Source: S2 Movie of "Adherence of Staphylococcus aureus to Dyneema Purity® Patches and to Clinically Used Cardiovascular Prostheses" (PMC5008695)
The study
The authors compare how Staphylococcus aureus attaches to yarn-composed and membrane-based patch materials used, or proposed, for heart valve and vascular prostheses, using colony counts, outgrowth time and flow-cell imaging.

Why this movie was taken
It is one of three flow-cell movies, each of a different material. This one shows a strip of Bard DeBakey Elastic Knitted Polyester Fabric, a yarn-composed clinical material, glued to the bottom of a flow-cell channel. The bacteria are methicillin-resistant S. aureus MW2 carrying a GFP plasmid (green), seeded in the bubble trap of the flow cell so that cells keep arriving with the medium (LB with chloramphenicol, 37 °C, 250 µl/min). Single panel: bright field (fabric) overlaid with the GFP channel, 10x objective on a Leica SP5, middle of the strip. One image about every 7 min; the printed clock (h:min:s) runs from 0 to about 5 h 43 min. Scale bar 250 µm.

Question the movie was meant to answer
Do bacteria attach to and grow on this material under flow, and if so, when, where and how much?

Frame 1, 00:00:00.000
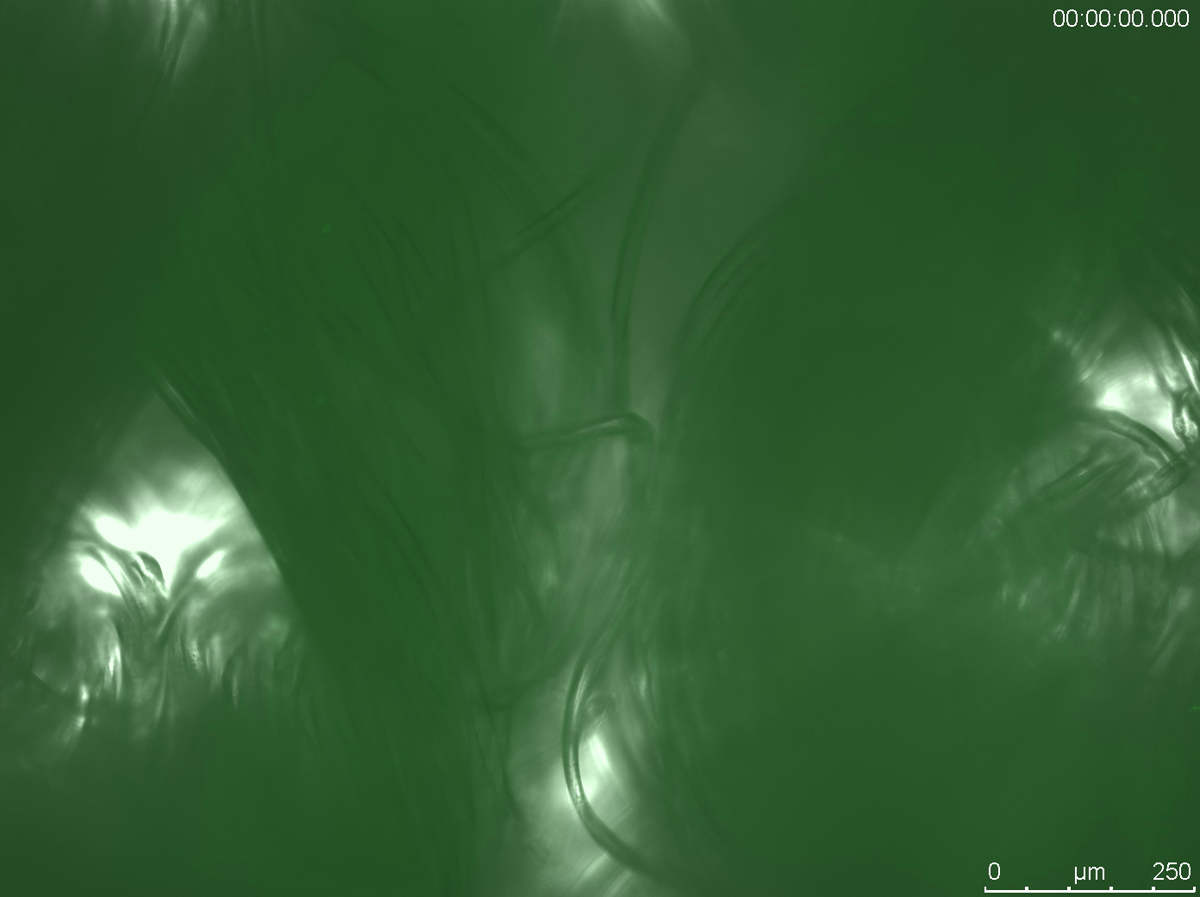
The system is a colonising population of methicillin-resistant *S. aureus* meeting a knitted polyester fabric. Each coccus is about 1 µm across and non-motile, so flow, settling and diffusion must deliver it to a fibre. In other work, staphylococci first hold to bare polymer through hydrophobic and charge interactions, helped by wall teichoic acids and the autolysin Atl, then divide and bind one another through polysaccharide, protein and extracellular DNA. Many of their adhesins recognise host proteins such as fibrinogen, which plain LB does not supply, so this assay mainly tests direct attachment to polyester. Chloramphenicol keeps the GFP plasmid selected, so local GFP gain should report bacterial accumulation by arrival, division or both.

The fabric offers dense yarn bundles, seen as dark bodies, with light passing through the gaps and loose single filaments bridging them. Those crossings probably slow the flow and shelter cells from shear.

At time zero the fabric appears essentially uncolonised: the GFP channel gives an even haze across yarn and gaps, probably background, with no clear clusters along the filaments, even in the close-up. A few faint specks are ambiguous. Single cells would be hard to detect at 10x, and opaque yarn could hide others, so sparse early attachment cannot be excluded.

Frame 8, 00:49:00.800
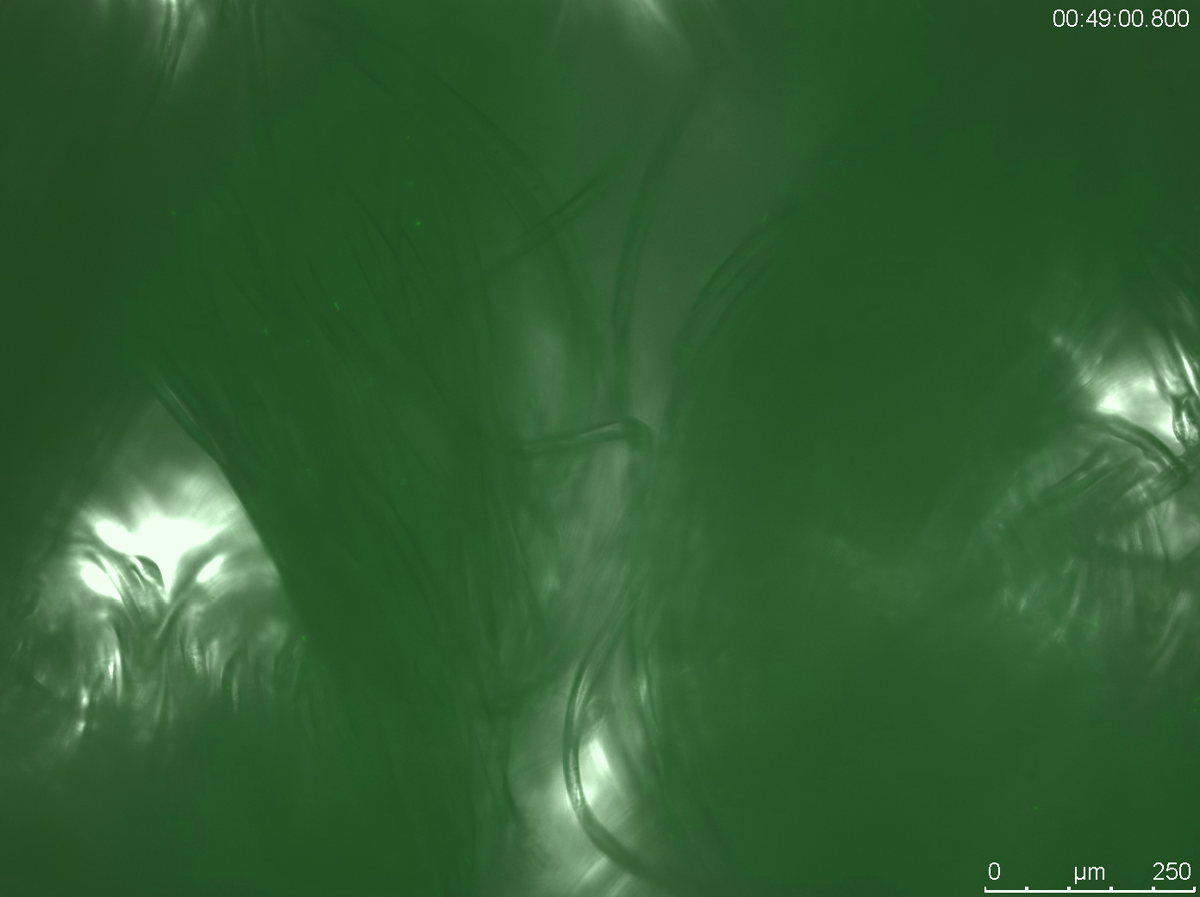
The bacteria are now reaching the polyester, and a few appear to be holding on, but the population is still in the arrival phase. The GFP specks over the left yarn bundle at 14 min have all left their places by 21 min, when a different set is present, and these too are gone by 28 min. They were probably cells or small clumps carried past in the medium, or held too weakly to resist shear. One speck behaves differently: it stays at the same spot on that bundle from 28 to 49 min, which fits firm attachment or trapping between filaments.

That speck becomes elongated by 35 min and about 40% brighter by 49 min. Division could explain this, since *S. aureus* doubling times of 22 to 57 min are reported across strains and broths (PMC11465882), but an added cell or a change of orientation would look the same. At several micrometres long it is probably already a small group of cocci. A brighter speck higher on the bundle and another at its edge are new at 49 min, and one frame cannot show whether they are attached. No large colony has formed, and the unchanged haze elsewhere supports its reading as background.

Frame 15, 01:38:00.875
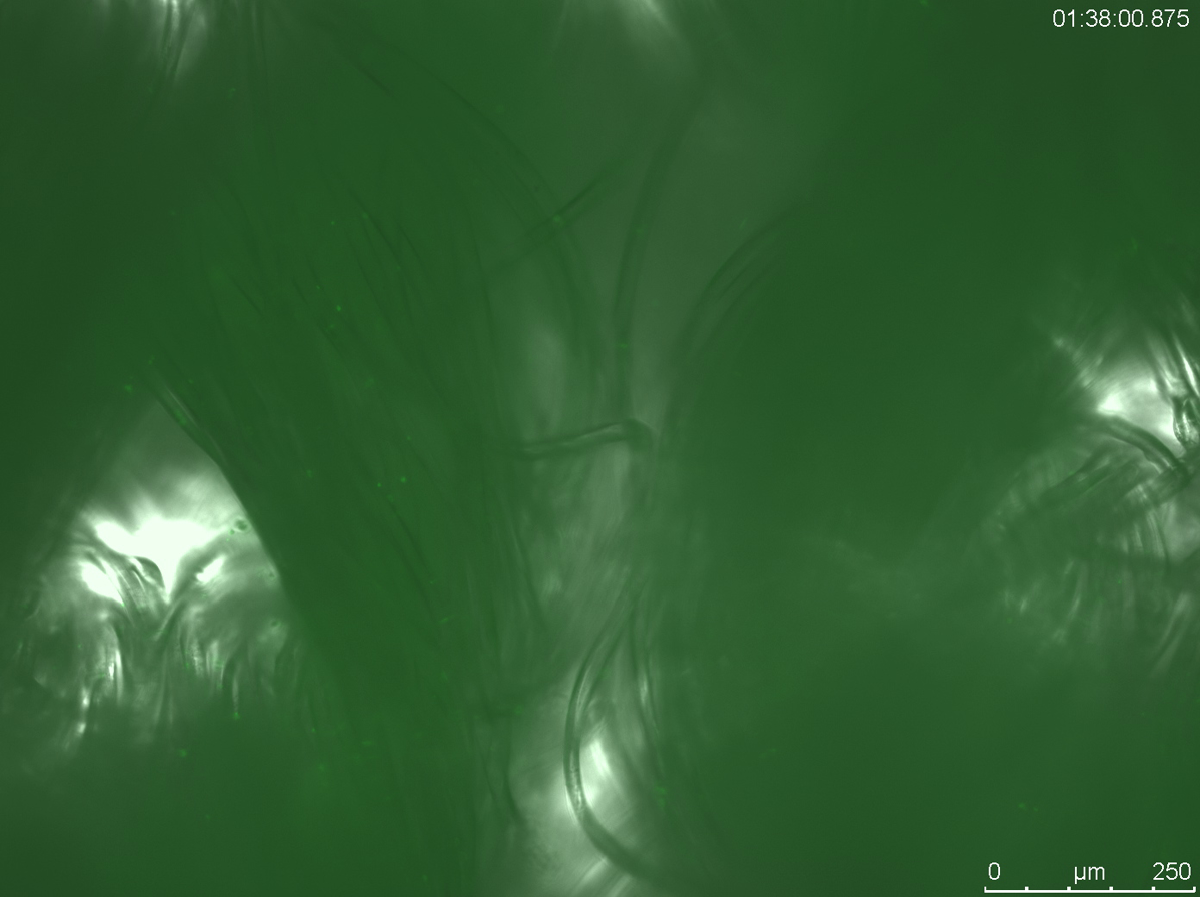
The bacteria have moved from sporadic contact to stable attachment, though growth of single sites is not yet clear. GFP specks have multiplied over the left yarn bundle and around its neighbouring gap, and several, including one below the gap, hold their positions from about 1 h 10 min onward. The long-held speck on the bundle is still there: it brightens until 1 h 17 min, then loses about half its GFP and one end by 1 h 24 min, so at 1 h 38 min it holds no more signal than at 49 min. Gain by division or capture and loss to the flow seem roughly balanced there. The brighter speck higher up at 49 min has gone, so it was transient.

The most conspicuous cluster was not built in place. Between 1 h 03 min and 1 h 10 min a two-lobed, light-blocking clump roughly 15 µm across appears near the edge of the bundle beside the gap; its GFP peaks at 1 h 17 min and then drops while the dark body persists. Such a body within 7 min must be a preformed aggregate delivered by the flow, and it is still shifting along the edge.

Specks also mark a filament crossing, perhaps a sheltered site. The right bundle shows few, so colonisation is patchy.

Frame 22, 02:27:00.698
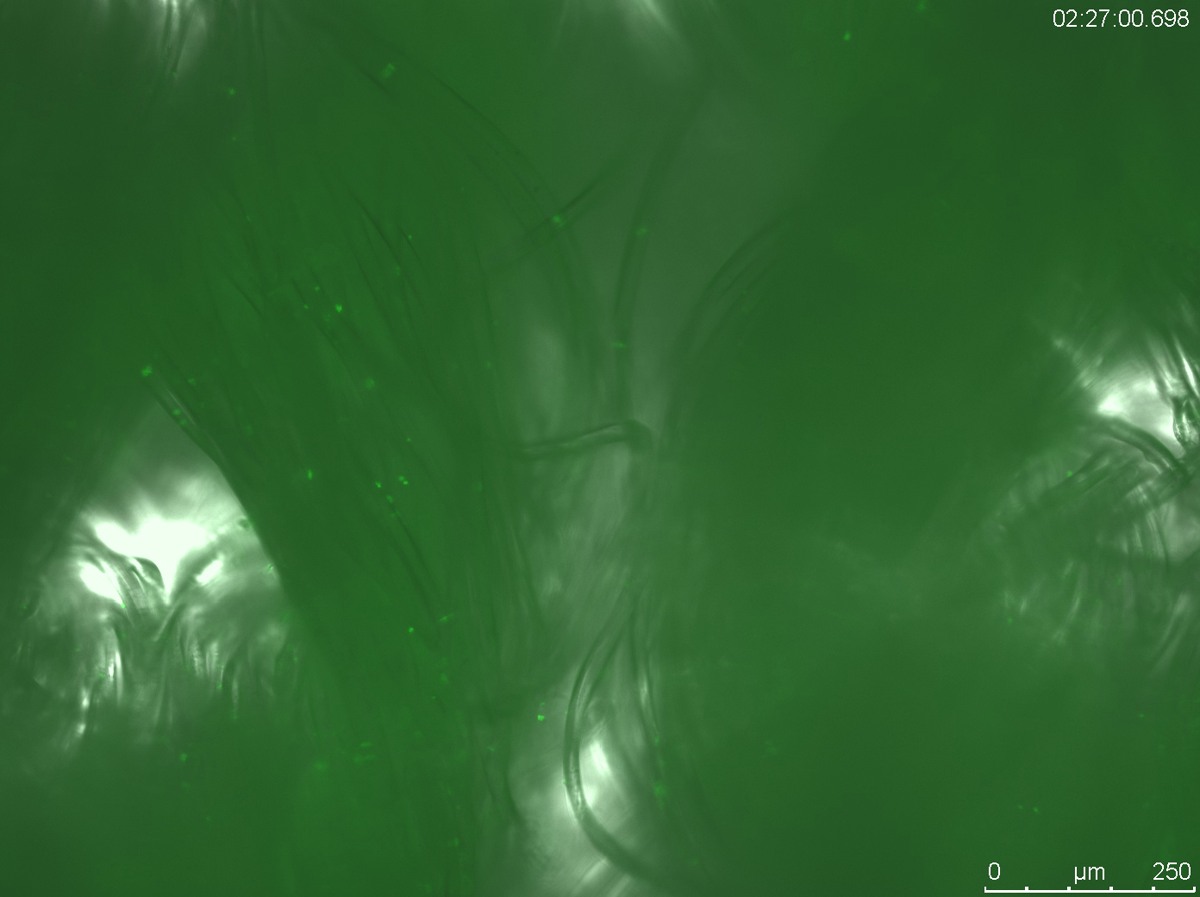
The attached bacteria are now multiplying on the polyester, and new sites are being seeded at the same time. Many GFP specks on the left yarn bundle, including the long-held one, stay in place and brighten from about 1 h 52 min, most clearly after about 2 h 06 min. Of 13 sites that can be followed from 1 h 38 min, 10 are still there and have gained almost fourfold on average in 49 min. That equals one doubling every 25 min or so, near the fast end of reported *S. aureus* rates, so division could explain most of it, with captured cells or more GFP per cell adding to it.

Other cells mark new footholds on loose filaments and at the tip of the left gap. The filament-crossing cluster also strengthens, consistent with shelter from shear. The right bundle still carries few visible clusters.

The dense aggregate beside the left gap does not keep growing. Its dark body works its way along to the bundle's edge, some 10 to 15 µm from where it first lodged, and rests there at 2 h 27 min with its GFP no weaker than at 1 h 38 min. It therefore behaves as a loosely held clump being pushed into a corner of the yarn rather than as a growing colony. Colonisation remains separate microcolonies, not a continuous biofilm.

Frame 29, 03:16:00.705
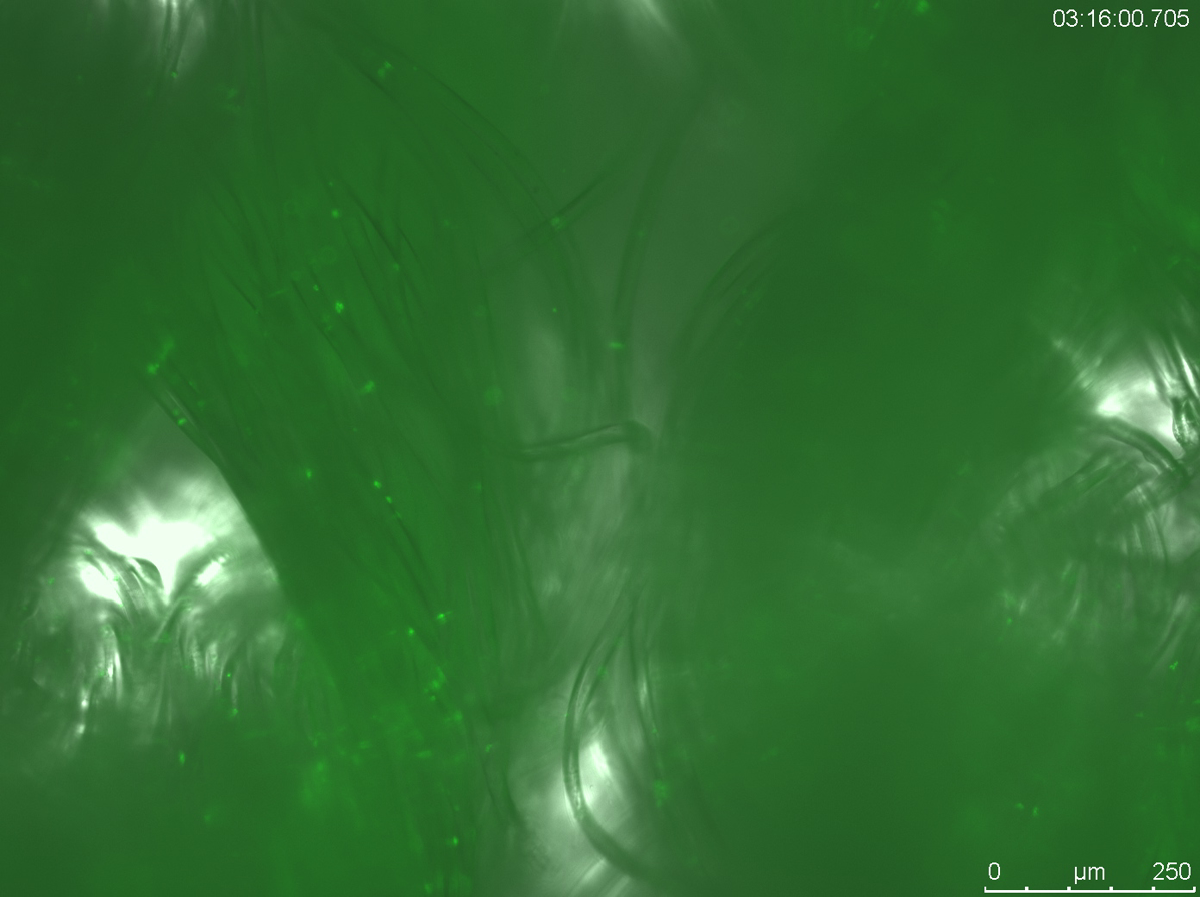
The attached bacteria are building microcolonies at many sites, and growth now shows beyond the sharpest plane of the fabric. On the lower left yarn bundle, GFP specks brighten in place and join into small irregular clusters, gradually through the whole interval. Blurred GFP patches strengthen around them over the same period. Because these patches stay put, they probably report out-of-focus colonies at other depths in the yarn rather than drifting cells. Sites that persist gain about twofold in 49 min, or one doubling, which is slower than in the previous interval. The bacteria at the left gap's tip spread into a short branched cluster, perhaps along filaments.

Attachment is still reversible: about a third of the sites seen at 2 h 27 min can no longer be found at 3 h 16 min. A bright cluster beside the lower central gap was swinging back and forth by 10 to 20 µm between frames since 1 h 52 min while it brightened. It moves again by 2 h 34 min, and by 2 h 41 min only a blurred spot remains about 25 µm away. It was probably held on a flexible tether or a loose strand that then gave way or moved out of focus. One of a close pair on the bundle is also lost by 2 h 55 min. The filament-crossing cluster dims by about half at 2 h 48 min and partly recovers, which weakens my suggestion that crossings shelter growth. Faint patches now appear on the right bundle, so colonisation is broadening there but remains patchy.

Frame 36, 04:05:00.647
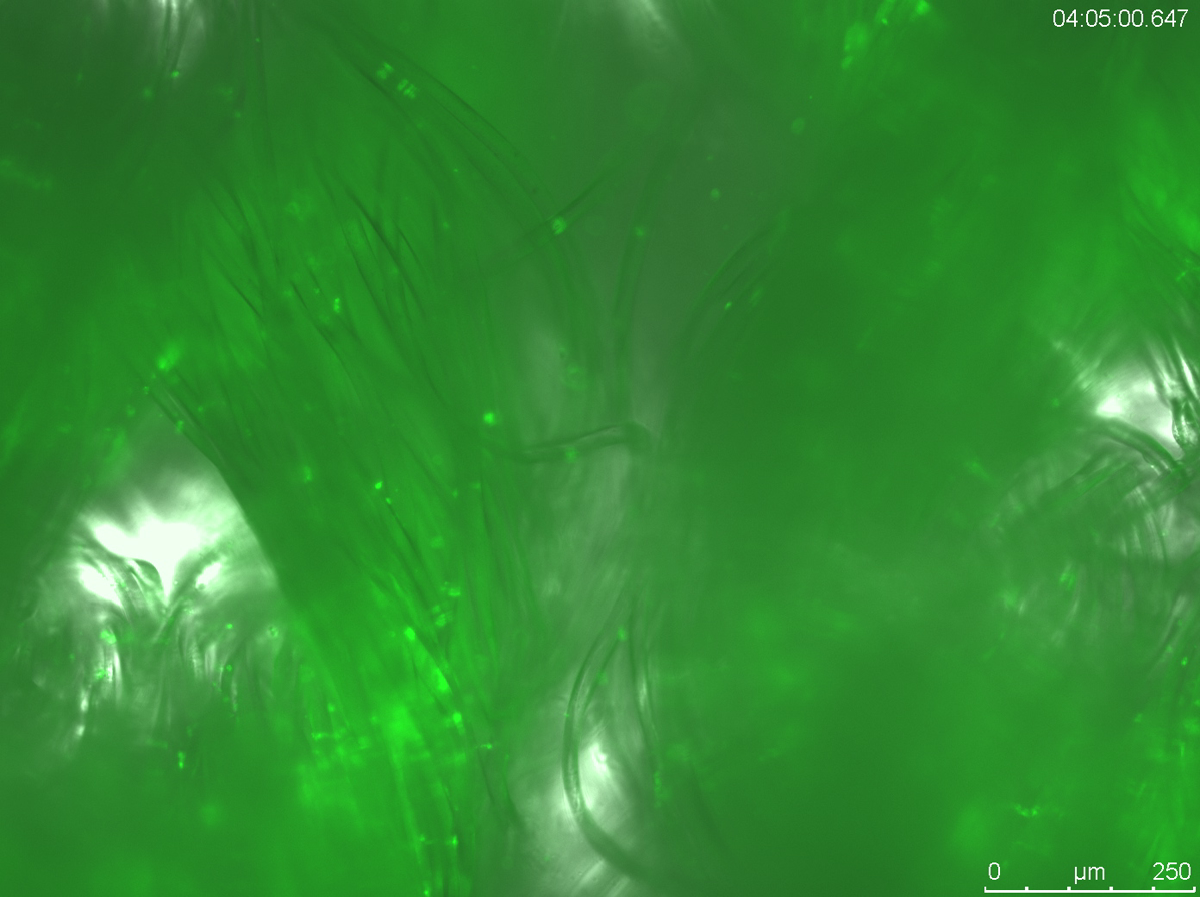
The bacteria are now accumulating through much of the yarn, and the lower left bundle has become the main growth site in this plane. GFP above the starting level nearly triples over the field in 49 min, about one doubling every 33 min, as clusters brighten and merge along filaments. Growth at a steady exponential rate plus capture could explain this. One step could not: between 3 h 23 min and 3 h 30 min GFP jumps by over 40% in yarn and gap together, so an optical or detector change probably contributes there. GFP-lined strands crossing the bundle's main direction suggest colonisation of filaments at other depths.

Diffuse GFP gains about threefold over both bundles but only about twofold in the upper central gap. Suspended cells or rising medium fluorescence alone would not readily produce that pattern, so I now read much of the added haze as out-of-focus bacteria in the yarn.

Turnover is strong. The speck held since 28 min, by now a cluster, loses about two thirds of its GFP by 3 h 30 min while neighbouring clusters brighten, so part of it probably broke away; the remainder then regrows. Another cluster on the bundle is gone by 3 h 44 min, and so is a speck on a loose central filament. At the left bundle's inner edge, a blurred blob hovering nearby shifts and sharpens into a bright cluster within 14 min, too fast for division, so it is best read as a clump that settled or came into focus. The filament-crossing cluster regains brightness.

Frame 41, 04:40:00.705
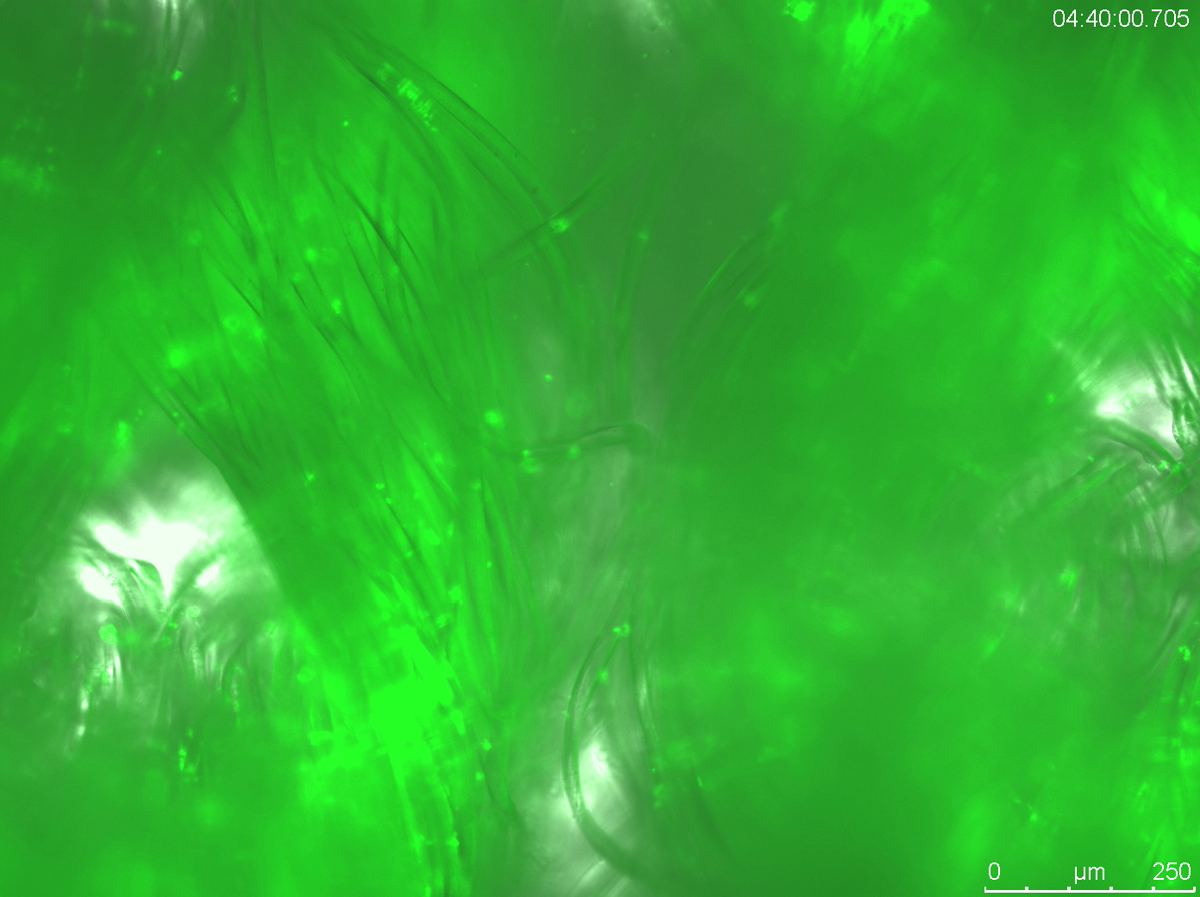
The bacteria have gone from separate microcolonies to a merged mass in the lower left bundle, while colonies elsewhere keep expanding. GFP clusters there enlarge along the filaments, bridge the spaces between them and fuse into one patch by about 4 h 26 min, which then widens. In yarn that is not yet saturated, GFP above the starting level about doubles in these 35 min, as one round of division would predict, so division by an already large population probably now outweighs capture. The saturated patch itself triples in area between 4 h 26 min and 4 h 40 min; that overstates growth, because bright yarn next to it is simply reaching the detector's ceiling. Extracellular matrix may be binding the mass together, but it is not labelled.

Clusters also grow at the upper right yarn, along the upper loose filaments and beside the left gap's tip. Diffuse GFP rises most over the bundles, but the upper central gap gains by about the same factor as the right bundle, so in this interval light spreading from the yarn or suspended cells could account for the gap's share. Light still passes through the gaps, so growth has not plugged them. Turnover persists: bright specks appear beside and over the central gap for one or two frames. Specks on the left bundle that seem to fade mostly lose contrast as the yarn around them brightens, which is not evidence of detachment.

